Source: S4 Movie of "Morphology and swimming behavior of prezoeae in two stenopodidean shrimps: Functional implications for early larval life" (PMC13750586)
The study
The authors kept egg-bearing females of two shrimps, the deep-sea sponge associate Spongicola venustus and the shallow-water, free-living Stenopus hispidus, until their eggs hatched. They described the prezoea, the brief stage just after hatching when the body is still enclosed in a thin embryonic cuticle, and filmed its behavior.

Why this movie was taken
It is the swimming record for Stenopus hispidus; a companion movie shows the other species. The larva is untreated and unlabelled, with no fluorescent marker; colors are those of the animal and the lighting. It was filmed with an iPhone 15 mounted on a stereomicroscope, in 8x slow motion. There is one panel, seen through the round field of view, with no printed clock or scale bar. The water temperature during filming is not stated. Preserved prezoeae of this species were about 2.9 mm in total length. The file has 545 frames, about half of them repeats.

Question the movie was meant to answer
How does the prezoea swim, that is, which body parts move, in what pattern, and how does the body travel as they do?

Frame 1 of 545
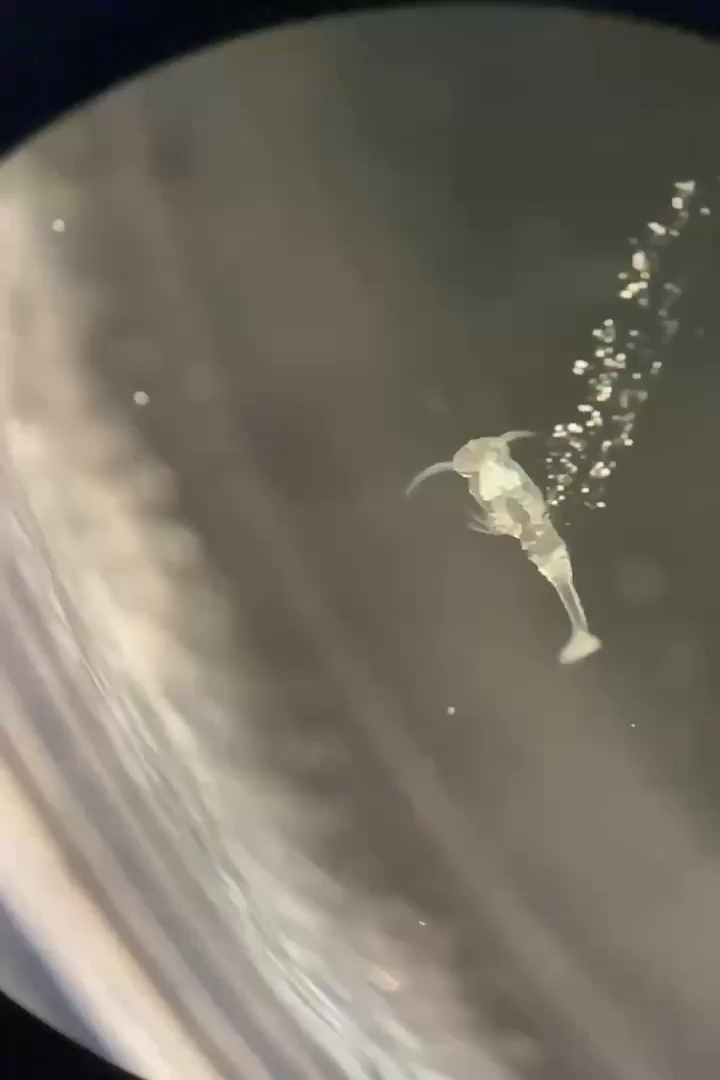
This is a newly hatched *Stenopus hispidus* prezoea, a short-lived larva still wrapped in a thin embryonic cuticle. Its head and thorax carry the antennae and the maxillipeds, and a muscular abdomen ends in a flattened telson. In decapod zoeae generally, the feathery outer branches (exopods) of the maxillipeds row the animal through the water, while abdominal flexion drives escape or steering. In a prezoea the cuticle can sheathe the setae, so those paddles may have less area. Decapod nauplii instead swim with head appendages, especially the antennae. The movie asks which of these motors this stage uses, and whether each stroke carries the body forward. At 8x slow motion, strokes are stretched enough to follow.

Here the larva is in open water with its abdomen nearly straight and the telson trailing, not tucked under as in an egg. Two curved appendages, probably the antennae, reach out on opposite sides of the head, one clearly longer in this view, and finer limbs, probably maxillipeds, project from one side of the thorax. The denser, paler front of the body probably holds remaining yolk, while the rear abdomen is slender and translucent. The spread antennae could be at any point in a stroke; one frame cannot show beating or the direction of travel.

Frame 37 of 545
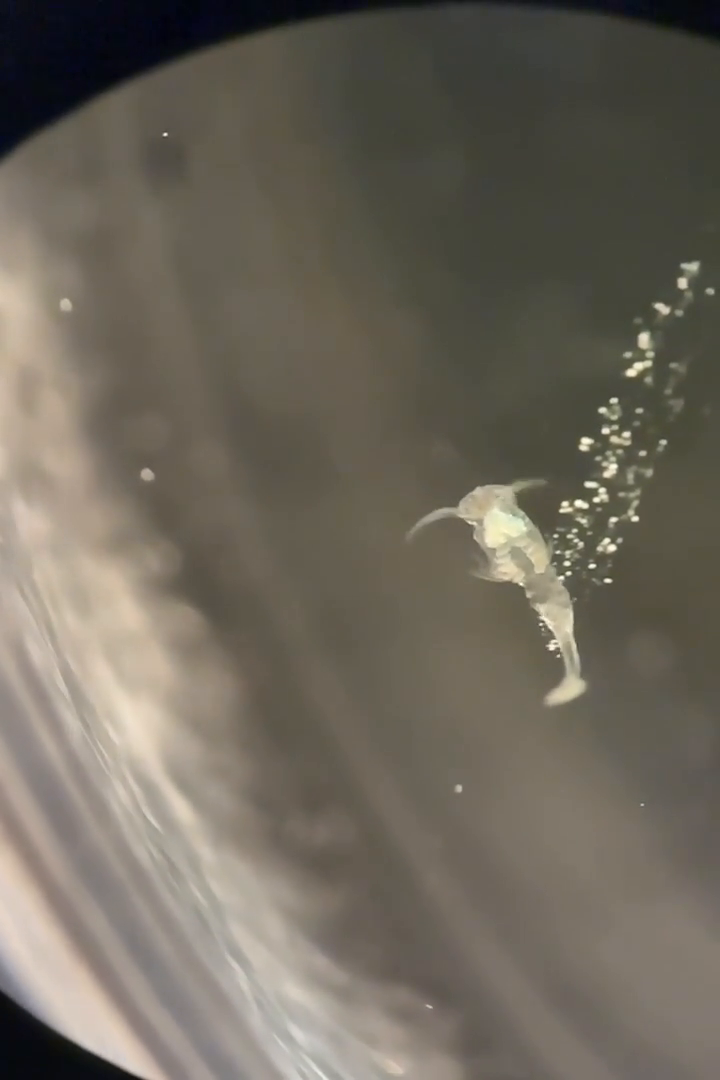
The prezoea is rowing with its antennae, the first direct evidence for which motor it uses. Muscles at the antennal bases probably swing both limbs together. Two beats are complete here: both limbs sweep back, reach ahead of the head, sweep back again with blurred tips, then recover partway and stay almost still out to the sides with tips curved backward. No comparable beat shows in the maxillipeds, which stay folded out from the thorax, or in the abdomen, which remains nearly straight with only a slight change in telson angle, so no tail flip occurs.

Because the whole view shifts, travel must be judged against the suspended or settled particles. Against these, the larva advances head-first on both backward sweeps, by about 14% and then 8% of its length, and hardly moves during the forward reach between them. It then slips tail-first by about 11%, for a net gain of little more than a tenth. The slip starts as the antennae recover but continues while they are held still, so drag from the return cannot explain all of it. Sinking with the head tilted upward is a likely part.

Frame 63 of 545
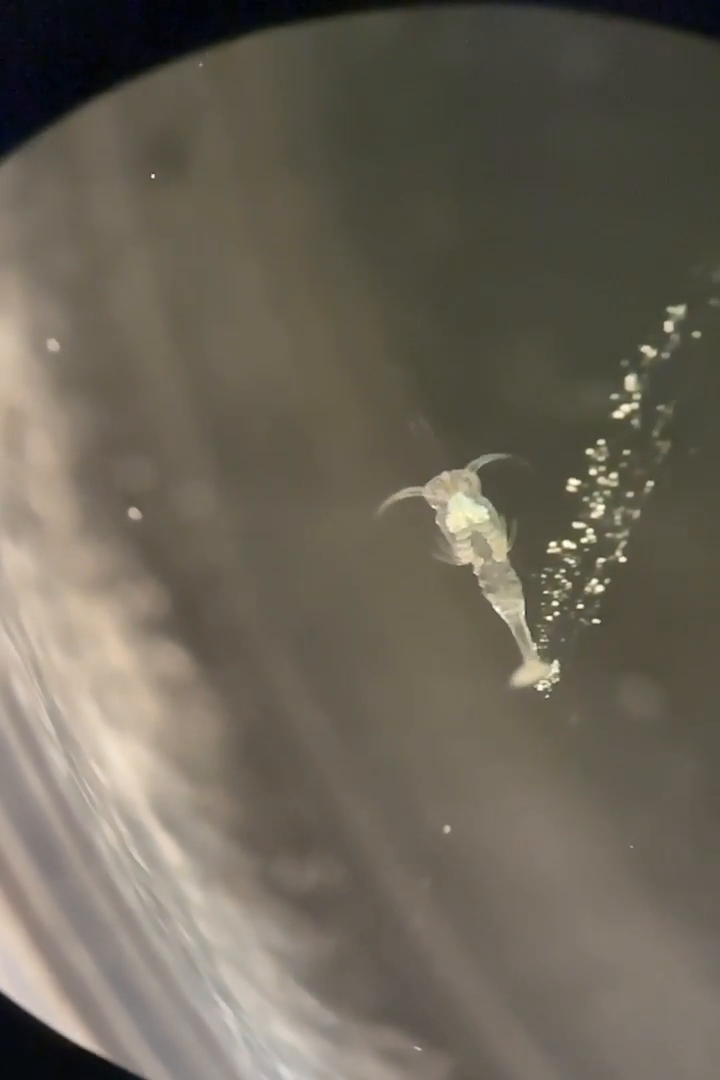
The prezoea is still propelled by its antennae, and the link between stroke and travel is now clearer. Both antennae swing together: swept back early on, sideways, reaching ahead of the head, swept back again, then out to the sides. Measured against the particles, the larva gains about a quarter of its length, head-first. Most of this comes in one surge that starts as the forward-held antennae sweep backward, so this sweep is probably the power stroke.

Forward motion then nearly stops as the antennae sit out to the sides, without the clear backward slip seen earlier. Water drag probably brakes so small an animal quickly, while the backward-curved antennal tips may reduce resistance on the return stroke.

Maxillipeds now show on both sides of the thorax, probably because the body rolled slightly, but have no evident rowing beat. The abdomen stays extended, acting as a passive trailing body rather than a motor.

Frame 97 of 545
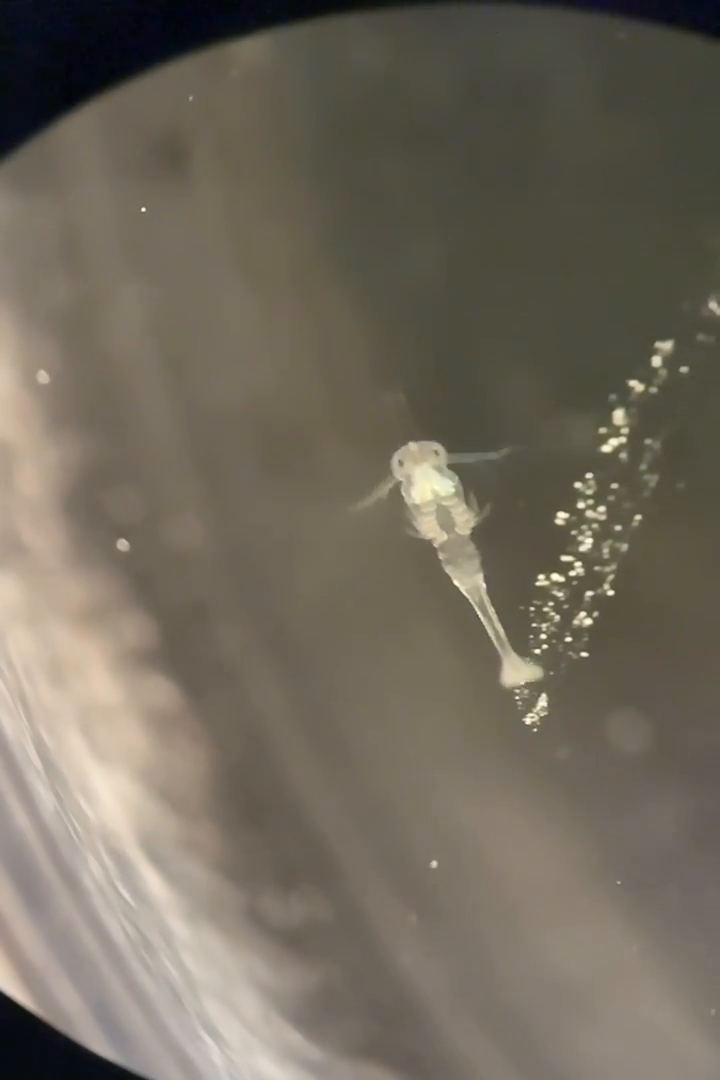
The prezoea keeps rowing with its antennae, but not every beat carries it forward. Both limbs swing back three times here. The larva first slips tail-first by roughly a tenth of its length, and the first backward sweep does little more than check that slip, gaining about 2%. The second sweep makes the body surge by about a fifth of its length. The head then creeps on, by less and less, as the antennae return to reach ahead, and surges again as the third sweep carries them just past sideways. The net gain is roughly a quarter body length.

The stronger gains therefore still fit a backward power stroke. No extra beat falls in the return, so the fading advance there is probably brief momentum or an effect of the body turning into view. The slip could be recovery drag or sinking.

Meanwhile the body looks longer, the telson shows a broader face and both eyes become distinct, so the larva has probably rolled and tilted into the viewing plane. Some of the head's apparent gain may come from this turn. The maxillipeds show no clear rowing and the abdomen makes no tail flip.

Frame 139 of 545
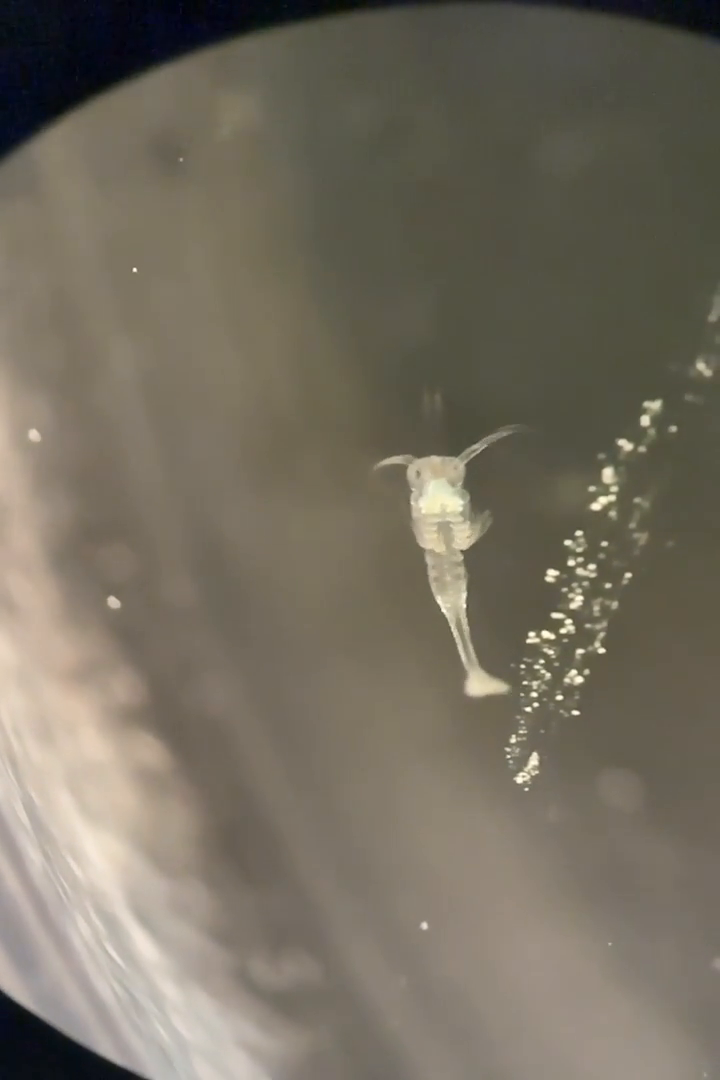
The prezoea now turns toward the particle trail by rowing with one antenna. Both antennae return from the sweep under way at the start. After that the antenna nearer the trail stays out in front and to the side, moving only slightly, while its partner on the far side makes two full beats. The head and thorax swing about 15° toward the trail, nearly all of it before that antenna pauses. This is the turn expected when thrust comes from the far side only, much as copepod nauplii reorient with a backward stroke on one side [PMC3480368]. The thorax turns first, briefly kinking the body, and the abdomen follows, so the telson probably resists the turn.

One-sided rowing is uneven. Against the particles, the larva slips tail-first by about a tenth of its length and the first one-sided sweep gains nothing. The second starts an advance of about a fifth that outlasts the sweep. Both antennae then pause with tips hooked, and the body stands still, for a net gain of about 15%.

Two fine processes, perhaps antennules, point ahead without an evident beat. The maxillipeds stay folded beside the thorax, and there is no tail flip.

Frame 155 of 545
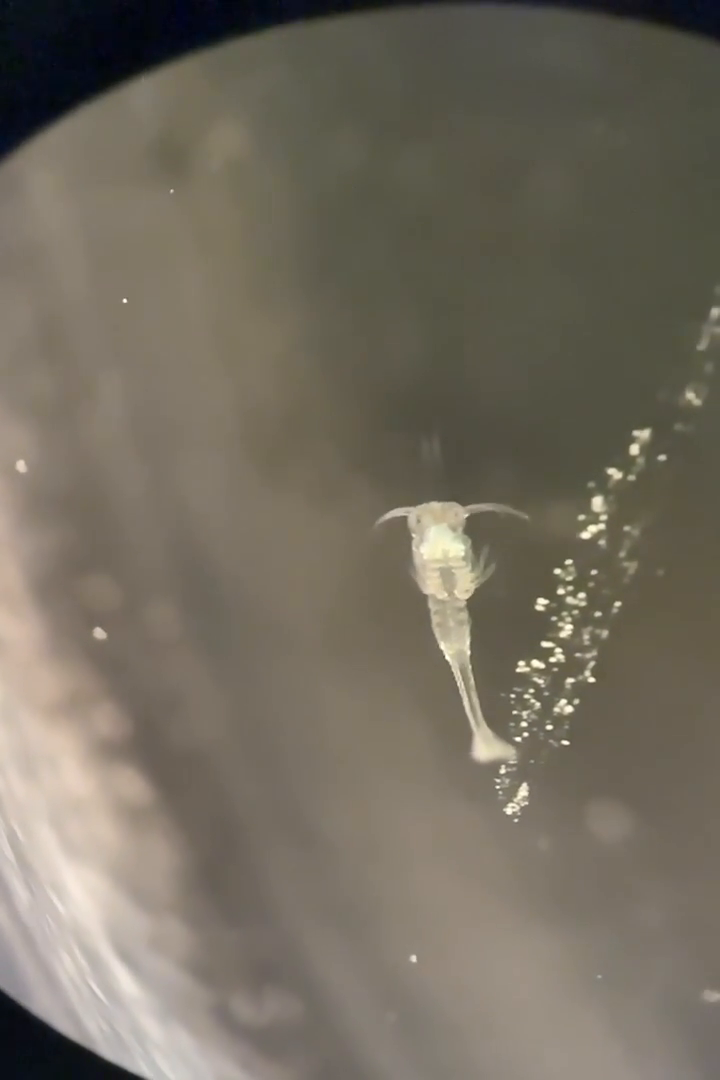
The prezoea takes up two-sided rowing again after a pause, but its first beat gains almost nothing. Both antennae are held at first. The antenna away from the trail then swings forward with its tip bent back, to match its partner, which is already forward. Measured against the particles, the larva slips tail-first by about 7% of body length, slowly at the end of the pause and faster during this return. That points to recovery drag, though sinking could add to it.

Both antennae then sweep together out to the sides, straight and blurred, and faster than the return. The slip stops but the head regains less than 1% of body length, so this stroke only halts the loss. Its arc is short, ending with the antennae straight out rather than swept back, which may be why it yields so little. The tips are hooked backward again at the end. Stiff antennae for power and bending tips for recovery would fit this.

The telson drops back farther than the head and the body looks about 7% longer, probably because the larva pitches into the viewing plane, though slight abdominal extension is possible. Heading barely changes. The maxillipeds splay a little but do not beat, so they may simply be moved by flow or a slight roll.

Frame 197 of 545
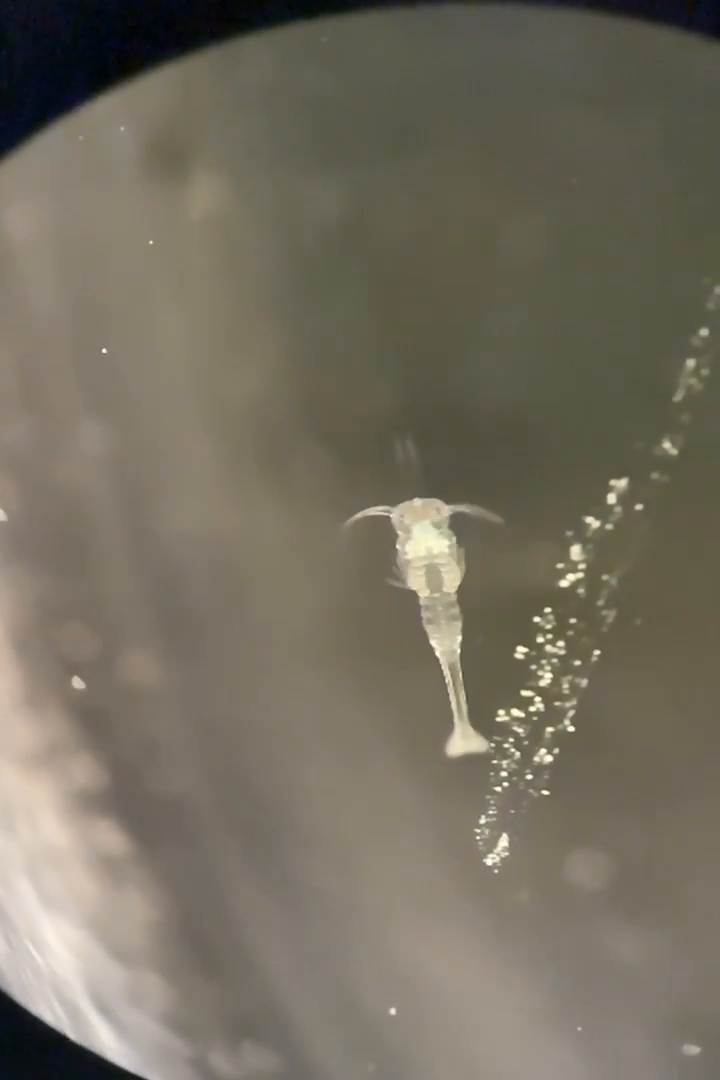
The prezoea now makes clear headway, and gain is repeatedly paired with the backward antennal sweep. The antennae beat together three times between a forward V and a swept-out posture. Measured against the particles, the head advances by about 16%, 7% and 6% of body length around the three sweeps. The return after the first costs nothing, but after the second the larva slips tail-first by about 8%. This strengthens the case for a backward power stroke and a return that is often costly. Net gain is about a fifth of a body length.

The antenna nearer the trail swings through a smaller arc than its partner and reaches less far forward, yet heading changes by only a few degrees. Small differences in arc may therefore be balanced by limb angle, roll or the trailing abdomen.

The antennal tips are hooked backward in every swept-out view, so natural curvature may contribute to the bend attributed to recovery drag.

The maxillipeds gradually become clearer on the opposite side of the thorax, probably because the body rolls, with no beat matching the antennae. The abdomen stays extended, and the telson trails.

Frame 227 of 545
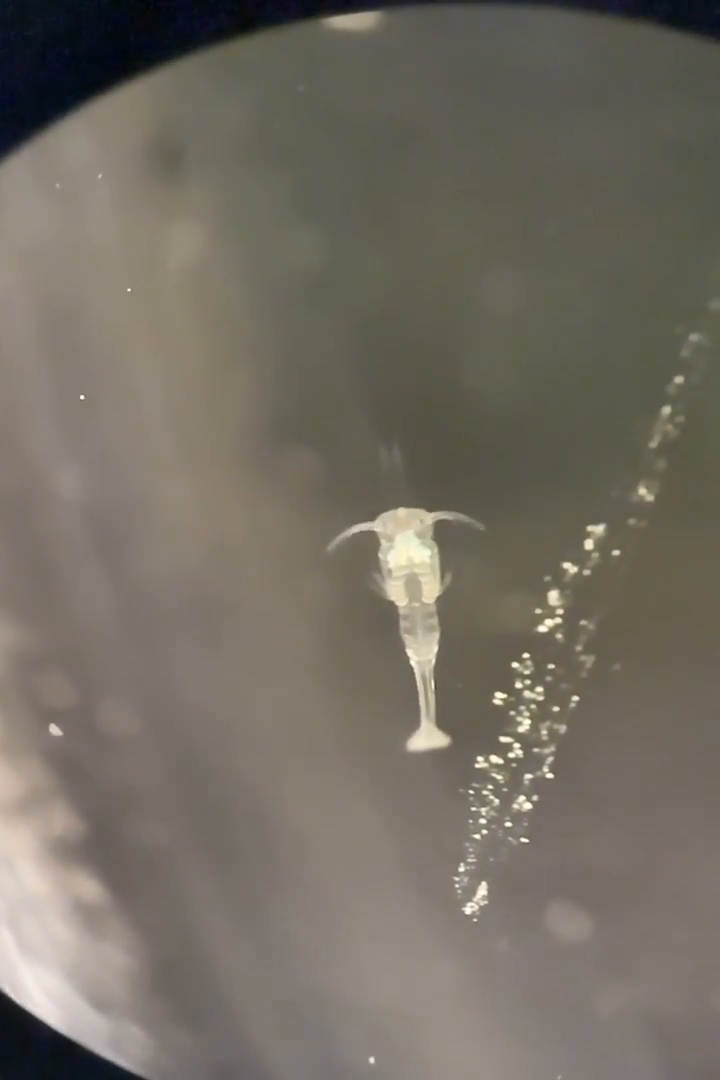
The prezoea completes two more antennal beats, and they differ sharply in what they gain. In the first, both antennae reach forward into a V, straighten, then sweep out. Measured against the particles, the head gains about 14% of body length on that sweep and just after it. In the second, the antennae recover out of step: the one nearer the trail is well forward while its partner still lies out to the side, and the partner catches up just before the sweep. The larva slips tail-first by 2-3% during this return, and the sweep, made by both antennae together, regains only about 3%. The staggered return may waste effort, though drag, sinking or a weaker stroke could also limit the gain. Net head gain is about 14%.

The antennae are curved as they swing forward but straight in the wide V as each sweep starts. This supports bending under drag on the return, perhaps added to a natural curve.

Heading turns a few degrees toward the particle trail. The body looks roughly 7% shorter and the maxillipeds show more evenly on both sides, so it has probably pitched and rolled. Neither maxillipeds nor abdomen visibly beat.

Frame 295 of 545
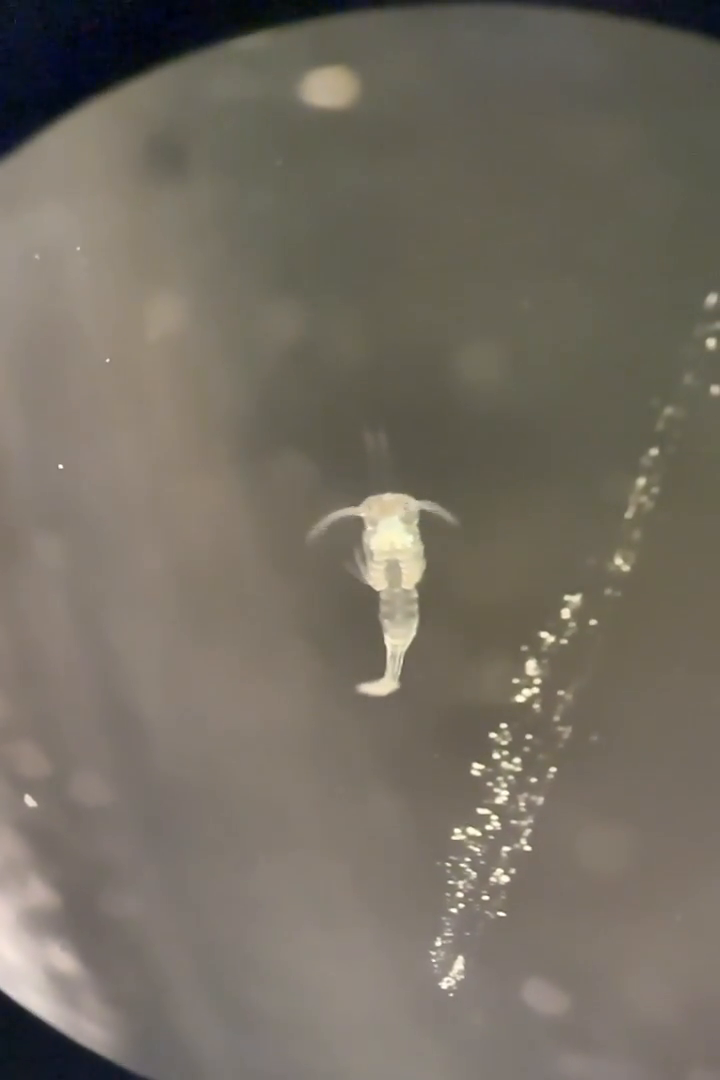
The prezoea makes its largest net gain so far, on five regular antennal beats, while its abdomen begins to bend. Both antennae swing five times from a forward V to a swept-back posture. Measured against the particles, each backward sweep carries the head forward by about 9-12% of body length, and most returns cost a slip of up to about 5%, for a net gain of nearly 40%. Progress is therefore a series of steps rather than a steady glide, and it comes from repeating modest strokes without a long pause or a failed beat.

The antennae pass straight through the middle of the sweep, end it curved, and return with their tips trailing. Straight limbs for power and bent ones for recovery fit this well, though some curve may be natural.

The head and thorax keep their apparent length, but the abdomen shortens by roughly a quarter and the telson swings away from the particle trail. The abdomen has therefore probably flexed out of the viewing plane, rather than the whole body pitching. Abdominal muscles might be trimming posture or steering, though passive bending is possible. The bend builds up across several beats, unlike a tail flip. The maxillipeds fade on one side, consistent with a slight roll, and show no clear beat.

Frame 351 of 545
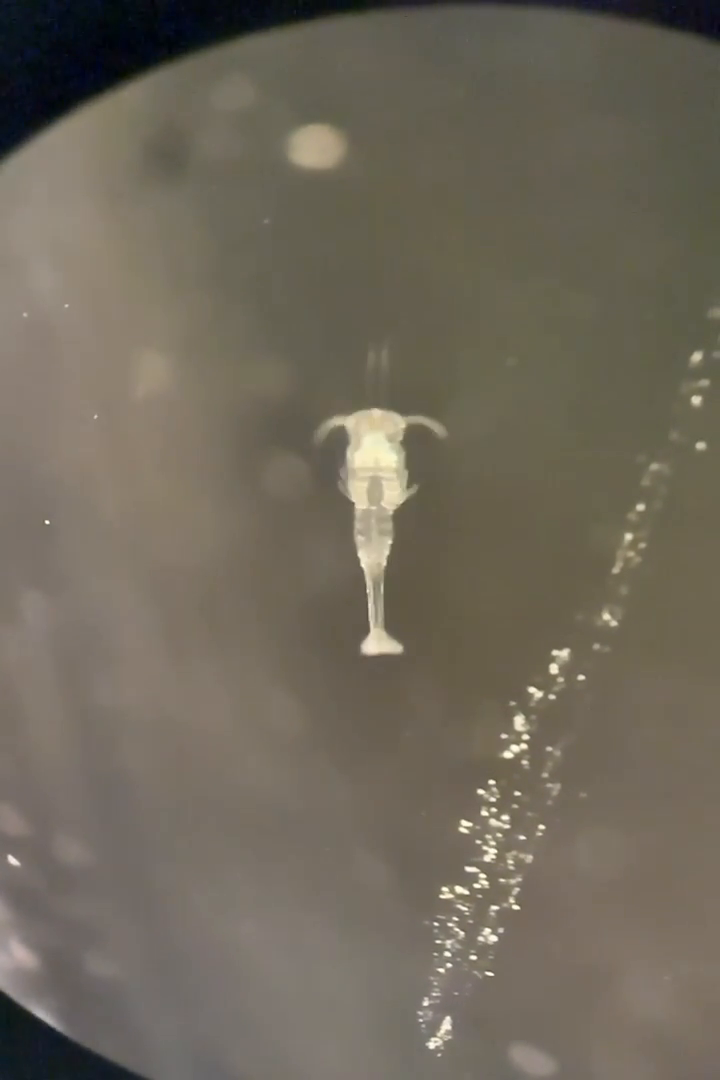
The prezoea straightens its abdomen and swims faster, gaining almost 60% of a body length head-first against the particles, its best run so far. It makes four antennal beats. The first is weak: the antenna nearer the trail reaches forward alone while its partner stays out to the side, and the sweep gains only about 3%. In the next three both antennae reach well forward and sweep well back, straight in mid-stroke, and each carries the head forward by about a fifth of body length. Their returns, with trailing tips, cost only about 2%. The beats come no faster than before, so the greater speed goes with a longer stroke made on both sides together.

The head and thorax keep their length while the abdomen lengthens by roughly a third or more, so the earlier bend was reversible. The telson also travels forward, so the gain is not merely extension. A straighter abdomen may cut drag, though swimming nearer the viewing plane would exaggerate both the gain and the antennal arc. The maxillipeds show on both sides, probably through roll, without a clear beat.

